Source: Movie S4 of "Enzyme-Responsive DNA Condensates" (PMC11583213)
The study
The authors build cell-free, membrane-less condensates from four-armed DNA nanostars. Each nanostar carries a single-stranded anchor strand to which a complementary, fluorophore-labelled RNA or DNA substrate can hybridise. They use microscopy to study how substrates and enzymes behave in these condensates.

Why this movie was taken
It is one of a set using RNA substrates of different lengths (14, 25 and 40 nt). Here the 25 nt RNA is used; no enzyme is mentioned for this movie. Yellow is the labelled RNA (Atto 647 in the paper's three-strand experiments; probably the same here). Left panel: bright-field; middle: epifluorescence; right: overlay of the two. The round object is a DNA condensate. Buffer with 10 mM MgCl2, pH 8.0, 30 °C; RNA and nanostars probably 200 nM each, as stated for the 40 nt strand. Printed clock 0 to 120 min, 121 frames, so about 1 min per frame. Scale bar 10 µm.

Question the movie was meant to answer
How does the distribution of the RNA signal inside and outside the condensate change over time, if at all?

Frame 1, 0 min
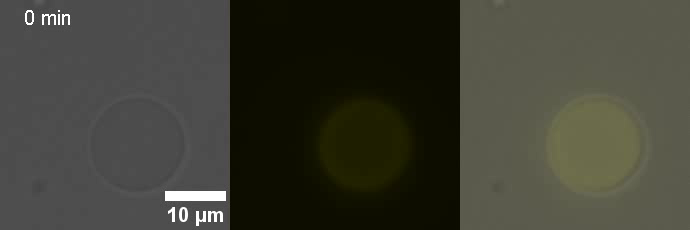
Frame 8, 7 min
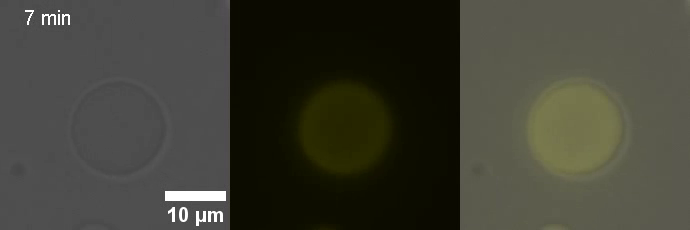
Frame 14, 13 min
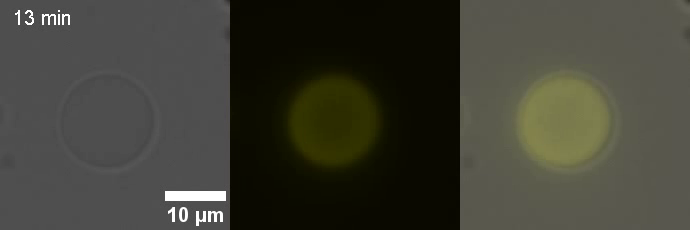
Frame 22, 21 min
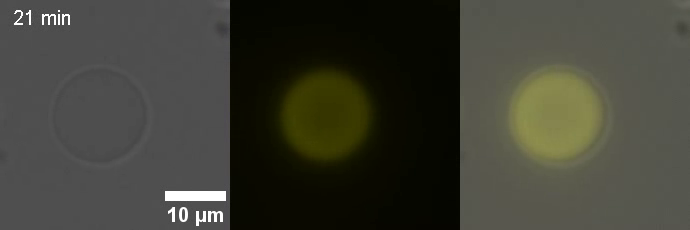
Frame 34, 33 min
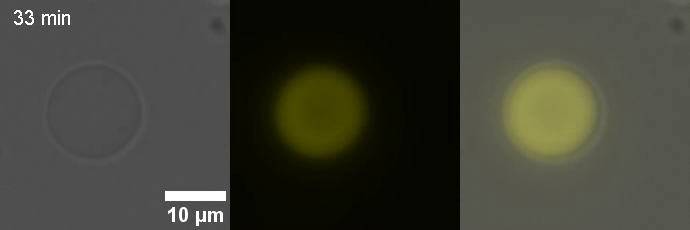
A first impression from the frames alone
The central dip looks too shallow for an empty core: probably a uniform RNA background plus an inward-filling outer zone. Seen: at 0 min the condensate's disc is already labelled and almost flat, and the later central dip is only about a tenth of the ring signal (note 1). Geometry: if RNA filled only a sharp shell from about 5.7 to 7.5 µm from the centre (ring position at 7 min), a simple depth projection would put the centre at roughly 37% of the ring, a dip of about 60%. Even with an empty core of 4.1 µm radius (33 min), the dip should be near 45%. Inference: either the core held considerable RNA from the start, or the gradient is broad, or the droplet is flattened, or defocus blur fills the dip. A weakly held or fast-penetrating RNA population spread through the network, plus a slower population captured from the surface inward, would explain both the flat start and the shallow ring. This challenges the notes' picture of a mostly unloaded core.

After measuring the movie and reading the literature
Shallow central dip mostly reflects widefield light
In one DNA droplet taking up labelled RNA, the centre looks almost as bright as the edge mainly because uptake began before the clock and out-of-focus light reaches the centre; a small early RNA fraction in the core is possible, but a large evenly spread pool is not needed.

What cannot be tested comes first. No sectioned image of early loading exists among the movies opened, nor an anchor-free or non-complementary control, and the stray-light halo was never measured separately. All S4 numbers come from one droplet.

The pixels are as described. At clock 0 the droplet is a labelled disc, its ring barely brighter than its centre. The dip is 9-16% of the ring until 33 min and fades as the ring moves inward. An empty core under ideal projection should give roughly 40-60%.

Two ordinary causes account for much of this. The clock starts after contact: condensates are added to premixed RNA, sealed and mounted before recording. At 0 min the signal is already 25% of final and extrapolates to zero 11-13 min earlier. And the imaging is widefield, with light spilling over: 19-22% of ring brightness lies more than 1 µm outside the droplet. For a truly empty core I predict a dip of 44-48% with no halo and 12-31% with a strong one.

That is not a full account. The kernels that best match the loaded droplet predict 25-31%, above what is seen, and those that match the observed dip fit less well. Inversion returns a core at 0-11% of final density at 0-7 min across kernels, and 1-5% with the best two. So the core was mostly unloaded, as the earlier notes said, and a minor early fraction remains possible.

A large weakly held pool is not favoured. In S9 (1 of 1 droplet) displaced 25 nt RNA leaves about 2% of its peak. In S6 (1 of 1) the digested droplet vanishes into the buffer. S9 has occupied anchors and S6 has fragments, so neither is the exact control. A one-population reaction-diffusion model follows the sequence only roughly, underestimating the dip at 13-33 min; a uniform pool did not improve it. Without halo, uniform-plus-shell fits best, with 9-15% uniform, which favours the reader.

All 3 other loading movies have shallow dips, deepest for 40 nt and shallowest for 14 nt. One droplet each, with different sizes and dyes, cannot establish a length effect.

Fig. S5 shows these rings, and Fig. 4c shows a nearly filled disc where OPM renders a dim core. Nearest known work, PMC9523701, models such fronts with blur and an insignificant partition term. Only the minor core fraction is left as new.

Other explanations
Uniform weakly held or fast pool plus surface-inward pool (reader): for, uniform-plus-shell fits best without halo (rms 0.31-0.57 against 1.65-2.3 for empty shell over 0-13 min), uniform part 9-15% of final, and the residual core noted above. Against: S9 free RNA about 2% (1 of 1 droplet), S6 no enrichment of digested fragments (1 of 1). The shared start time is weak evidence, since light leaked from the rim would also share it. About 12%.
Bound leading edge reaching the core (same population, slow binding): for, dip falls in the order 40, 25, 14 nt, one droplet each, with size, dye and focus confounded. Not separable here; about 25% as the larger cause.
Flattened droplet: height/width 0.7 barely changes the in-focus prediction (0.53, 0.53). About 1%.
Autofluorescence or bleed-through: nothing visible after digestion in S6. About 1%.
Display scaling, compression or focus drift: not testable without raw stacks; about 1%.

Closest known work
PMC9523701 (passages opened) is nearest: inward fronts of DNA strands in DNA condensates, confocal, modelled with entry rate, D, k_on and optical blur, partition coefficient found insignificant; early times missing through recording delay. Differs: DNA strands, amphiphilic nanostructures, confocal. PMC12373509 (passages opened): sharp linear fronts in swelling DNA condensates, a different mechanism. PMC11583213: source paper, opened. Others seen as search entries only. Left as new: only a possible minor early core fraction.

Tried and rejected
Sharp empty shell without halo: poor fit. Flattened droplet. Reaction-diffusion, one population, heavy-halo kernel only: rms 1.45-1.47; adding a uniform pool gave 1.7%, rms 1.47-1.51, no gain. That model underestimates dips (0.07 against 0.16 at 13 min, 0.06 against 0.10, 0.04 against 0.09), and was not run with a light-halo kernel, so it does not exclude the pool. Recovery test: inserted cores of 0, 0.1, 0.2 recovered with the right kernel; wrong kernels untested. Discarded: outer-zone densities in a check (above 1, edge/radius mismatch, which may also bias the core), S9 numbers in a check (wrong panel width), a check.

